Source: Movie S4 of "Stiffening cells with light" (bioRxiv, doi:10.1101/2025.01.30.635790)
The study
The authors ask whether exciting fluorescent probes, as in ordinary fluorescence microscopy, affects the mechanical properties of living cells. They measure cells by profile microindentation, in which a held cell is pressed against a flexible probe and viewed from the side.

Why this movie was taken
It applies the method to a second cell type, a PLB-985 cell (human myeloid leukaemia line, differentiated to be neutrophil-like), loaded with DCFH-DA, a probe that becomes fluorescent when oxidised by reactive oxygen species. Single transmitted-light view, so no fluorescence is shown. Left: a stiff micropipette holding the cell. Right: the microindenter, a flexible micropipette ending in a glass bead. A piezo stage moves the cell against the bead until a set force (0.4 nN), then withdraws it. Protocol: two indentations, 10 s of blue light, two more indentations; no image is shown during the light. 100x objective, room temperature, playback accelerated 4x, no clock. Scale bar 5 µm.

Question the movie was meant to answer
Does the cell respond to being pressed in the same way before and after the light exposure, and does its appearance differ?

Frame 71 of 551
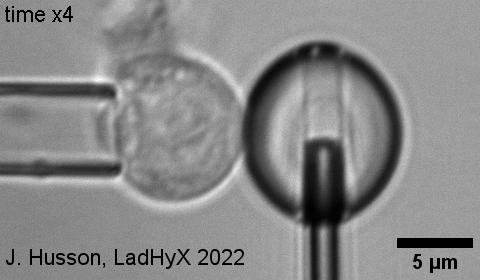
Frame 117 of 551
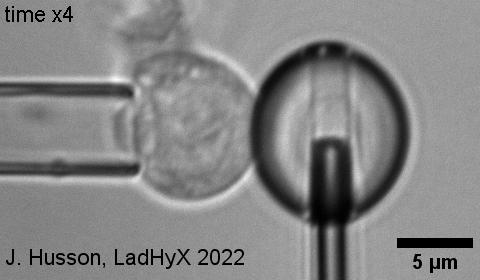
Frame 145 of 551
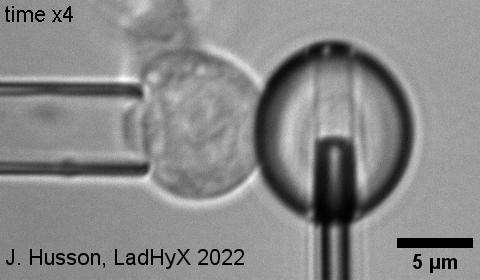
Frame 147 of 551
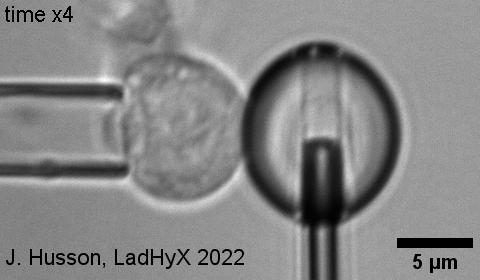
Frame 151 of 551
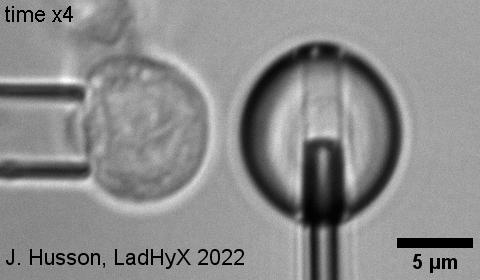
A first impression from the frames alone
The cell deforms about a third as far at similar force in both presses after the gap. Seen and measured in my notes: the cell yields about 1.0-1.1 µm in presses one and two, and about 0.2-0.4 µm in presses three and four, at a similar bead deflection of about 0.7-0.8 µm. The contact patch is also narrower late in the post-light presses. The change is a step between pairs, with close agreement inside each pair, which argues against gradual work hardening. Inference: light with probe probably stiffened the cell through cortex or cytoplasm, but one cell with no control cannot show the cause.

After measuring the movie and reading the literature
Cell turns much stiffer after brief blue light
After ten seconds of blue light, one white-blood-cell-like cell loaded with a fluorescent probe gave way only about a quarter as far when pushed with a similar force, which is the result the source paper already reports and plots.

The cause cannot be tested in this movie: it is one cell, with no dark or probe-free PLB control. What is seen is clear, and is the paper's own result.

I tracked the bead (force) and pipette tip (drive) in every frame. Peak bead deflection was similar in all four presses, 0.72-0.83 µm, at equal speed. The cell yielded 1.18 and 1.14 µm before the light gap, then 0.29 and 0.23 µm after it. Hertz stiffness coefficients went 0.65, 0.58, 4.24, 6.55, about 8.8-fold on average; without a model, depth fell 2.7 to 4.5-fold. Two other signs agree: the span between the halos beside the contact narrowed from 5.7-5.8 to 4.8-4.9 µm, and the cell's inner texture, distorted in presses 1 and 2 (correlation 0.69, 0.84), hardly changed in presses 3 and 4 (0.97, 0.96). Two details of the claim fail: depth falls to less than a third at peak, and the second pair does not agree closely, since press 4 is half again as stiff as press 3.

Slip into the pipette is 0.02-0.07 µm per press, under a tenth of the lost depth. Sideways moves of 0.3-0.4 µm between presses are too small to matter (inference).

In Movie S3 the lit DCFH-DA T cell shows the step (0.20, 0.20, 0.84, 1.26) and its dark partner does not (0.15, 0.19, 0.14, 0.18). The unlit endothelial cell of S8 is flat. The lit one of S9, with another sensitizer, rises steadily from the first press with no clear step. So the step is in 1 of 2 other lit cells measured, and 0 of 2 dark ones.

The paper, 'Stiffening cells with light', plots PLB cells in Fig 5B: 5.1-fold after blue light, 1.14-fold in the dark. Supplementary Table 2 gives 0% from cycle 2 to 3 in 55 dark PLB cells, the control the first reader wanted. The authors place the change mainly in the cell interior, independent of actin, and reproduce stiffening with H2O2, but in T cells and BAECs, not PLB cells; an antifade agent did not prevent it.

Other papers differ: photosensitizers stopped endosome motion with little viscosity change (PMC3874004), and dye excitation softened liver endothelium (PMC12781066).

What is left is a rise from press 3 to press 4 in 3 of 3 lit cells, but also in 1 of 2 dark cells, and S9 rose as much before light. Ordinary hardening may explain it. The finding is confirmed, its interpretation supported and already in the source, so it scores low.

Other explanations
1. Work hardening by repeated pressing. For: PLB cells stiffen 26-32% from cycle 1 to 2. Against: this cell shows none (0.90), the step is 7.3-fold, dark PLB cells 0% across the rest. Under 2% for the main step; likely part of the press 3 to 4 rise.
2. Tracking or contact-point error. Against: both pipette walls, model-free yield, halo span and internal texture agree. Under 1%.
3. Sideways repositioning of the pipette changed the geometry. For: moves fall between presses 2-3 and 3-4. Against: 0.3-0.4 µm, small against the radii; not tested directly. About 1%.
4. Cell slipping into the pipette before light. For: the tongue shifts about twice as much before (0.06-0.07 µm) as after (0.02-0.03). Against: that is under a tenth of the roughly 0.85 µm lost. Under 1%.
5. Blue light alone, no probe. Against: solvent-treated T cells rise 1.14-fold with blue light, not above dark. Repeated 4-s blue exposures do stiffen them by 5.9% per cycle. Not tested in PLB cells. About 3%.

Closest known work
Nearest: the source preprint itself (10.1101/2025.01.30.635790, opened): same cell type, probe, light, movie and conclusion. Left as new: nothing in the main claim; only the unreported rise from press 3 to press 4, which is weak.
PMC3874004 (passages opened): photosensitizer activation cut endosome diffusion 20-100 fold within seconds but raised local viscosity 2-fold or less; different readout, no whole-cell indentation.
PMC12781066 (passages opened): dye plus illumination arrested endothelial fenestrations through ROS but SOFTENED the cells by AFM; opposite sign, adherent liver endothelium.
PMC8718804 (passages opened): blue light and PC3 motility; retrieved passages give no stiffness.
Eight searches gave no closer paper.

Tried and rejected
Internal texture freezing after light: decorrelation over 30 frames only slightly slower (0.955, 0.951 before; 0.967, 0.967 after); too small to claim.
Backward pull on the bead during withdrawal (about -0.2 µm, frames 299-305 and 433-435): perhaps a tether, but it appears once before the gap and once after, so no effect of light.
Absolute modulus: not reported, as the indenter's bending stiffness for this movie was not found.
Step in S9: looked for, not found.

